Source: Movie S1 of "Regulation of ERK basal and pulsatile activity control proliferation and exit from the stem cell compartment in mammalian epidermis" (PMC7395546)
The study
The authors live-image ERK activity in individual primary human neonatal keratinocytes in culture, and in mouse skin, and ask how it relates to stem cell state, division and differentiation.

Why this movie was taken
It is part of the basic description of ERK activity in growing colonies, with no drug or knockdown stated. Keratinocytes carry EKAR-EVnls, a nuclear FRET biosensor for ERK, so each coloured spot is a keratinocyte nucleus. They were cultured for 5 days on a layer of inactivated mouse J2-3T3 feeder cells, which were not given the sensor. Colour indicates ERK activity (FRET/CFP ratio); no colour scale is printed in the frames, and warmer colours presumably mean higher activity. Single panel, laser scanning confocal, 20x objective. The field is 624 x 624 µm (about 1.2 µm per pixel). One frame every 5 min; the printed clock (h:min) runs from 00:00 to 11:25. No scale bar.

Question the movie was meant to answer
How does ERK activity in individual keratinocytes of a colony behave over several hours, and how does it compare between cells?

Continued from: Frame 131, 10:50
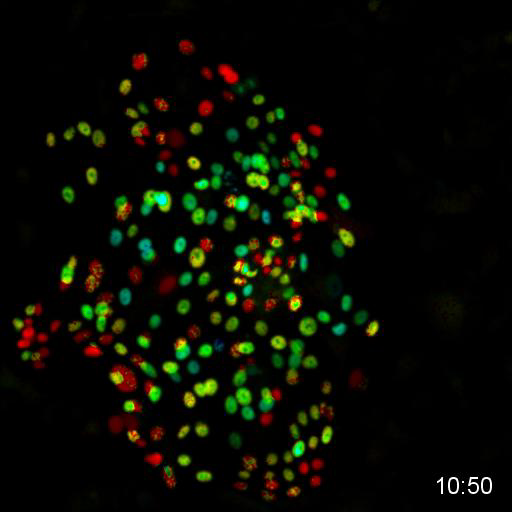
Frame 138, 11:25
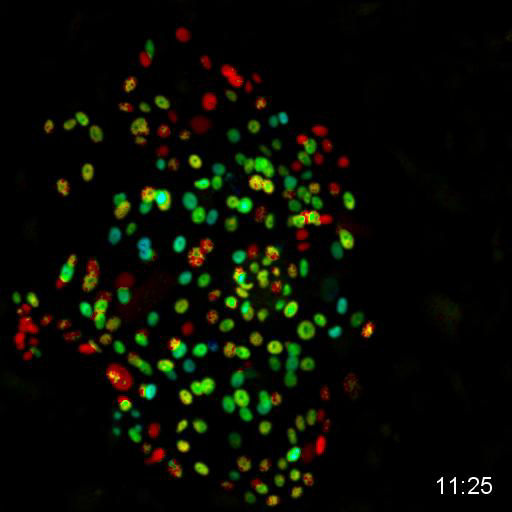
The keratinocytes end the movie still both dividing and pulsing ERK independently. Two adjacent cells at the lower-left rim, enlarged, dim and high at 10:50, turn low within 5 min of each other, by 11:10 and 11:15, and resolve into four small, low-ratio nuclei by 11:20, probably two sister pairs. An enlarged cell in the upper-left interior also drops, mixed at 11:00 and low by 11:05. The left-interior cell's sensor spreads abruptly by 10:55 into a faint, high-ratio area some 80 µm long, still present at 11:25. This supports nuclear envelope breakdown, probably in a broad, flat cell that has not fully rounded. A smaller neighbour also enlarges and dims, and fresh dim, high-ratio bodies appear near the lower-right and upper rims.

The two low daughters beside the touching upper-rim pair are both high by 11:05, only about 15 min after they were first seen, and stay high, while many presumed daughters in the central patch settle to intermediate, so post-mitotic ERK reactivation is often, but not always, transient.

In interphase, a large interior nucleus left of the patch rises to high by 11:15 and becomes mixed by 11:25, alongside the second pulse of its touching neighbour, whose first pulse it did not share. Neighbours' pulses therefore coincide only sometimes. The very large lower-left nucleus stays mostly high, so short pulses and long high periods persist side by side.

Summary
Human keratinocytes read EGFR–Ras–MEK–ERK input individually, and phosphatases let the nuclear sensor ratio fall within minutes. High-ratio nuclei lay beside low ones from 00:00. The whole colony first rose, from about 15% to 35% high nuclei by 00:35, then drifted down to 20–30%. Within that, some cells pulsed over about 20–30 min (02:20–03:00), a few rim cells flipped every 5–15 min, at the sampling limit (upper-left rim, 02:20–05:45), some stayed high for an hour or more, and about a quarter of the long-tracked nuclei never became clearly high. Neighbours only sometimes changed together: an interior cluster activated almost in sequence around 05:45–06:05, and a left-interior group rose at 09:00 and fell by 09:05.

Cells kept dividing, at least 25 times. The ratio was high during early mitosis, probably partly through Cdk1, fell around daughter separation, and often returned within about 25 min. Meanwhile the upper rim streamed about 80 µm along the edge in the first three hours while the lower rim hardly moved, and a roughly round patch about 400 µm across became an elongated sheet nearly 600 µm long by 11:25.

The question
The movie answers the question partly. It shows clearly that ERK sensor ratio is heterogeneous and changes cell by cell: mixed neighbours appear at 00:00 and still at 11:25, a complete pulse at 02:20–03:00, and long high periods in the very large lower-left nucleus. High cells favour the rim in every frame, on average about 48% of nuclei within 30 µm of the edge against 15% deeper than 80 µm, while a touching pair of left-interior nuclei remains low in the frames from 03:45 to 11:25.

No travelling colony-wide wave is evident, but the first 35 min show a shared rise whose cause is unknown, possibly the start of imaging. Local spread is unproven. The 5-min sampling, missing ratio scale, overlapping nuclei and mitotic sensor changes prevent reliable pulse rates or absolute levels. Nothing here links activity to stem cell state.

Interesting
1. Mitotic cells keep a high sensor ratio for mostly 20–30 min (extremes about 15 and 40), then drop around daughter separation (07:25–08:00, 08:35–09:00). Cdk1 probably phosphorylates the sensor, so these should not be counted as ERK pulses; ERK itself is reported high around G2/M but low in M-arrested cells (PMC4337632). I am fairly sure of the pattern, less of the cause. A phosphosite-mutant sensor, a cyclin B reporter and brief MEK or Cdk1 inhibition would test it.

2. Presumed sisters often regain a high ratio quickly but at different times (05:05–05:20, 07:25, 09:05–09:20, 10:00–10:10). Unequal contacts or inherited signalling components could cause this. Confidence is moderate. Lineage tracking with a histone marker, MEK inhibition at mitotic exit and later differentiation markers would test its cause and consequence.

3. A small, long-shrunken nucleus fragments, and two neighbours activate briefly (09:35–09:40), possibly through EGFR ligand release or stretch. Confidence is low, from one event. Laser ablation of single cells, with and without EGFR or ADAM17 inhibition and against random-position controls, would test it.

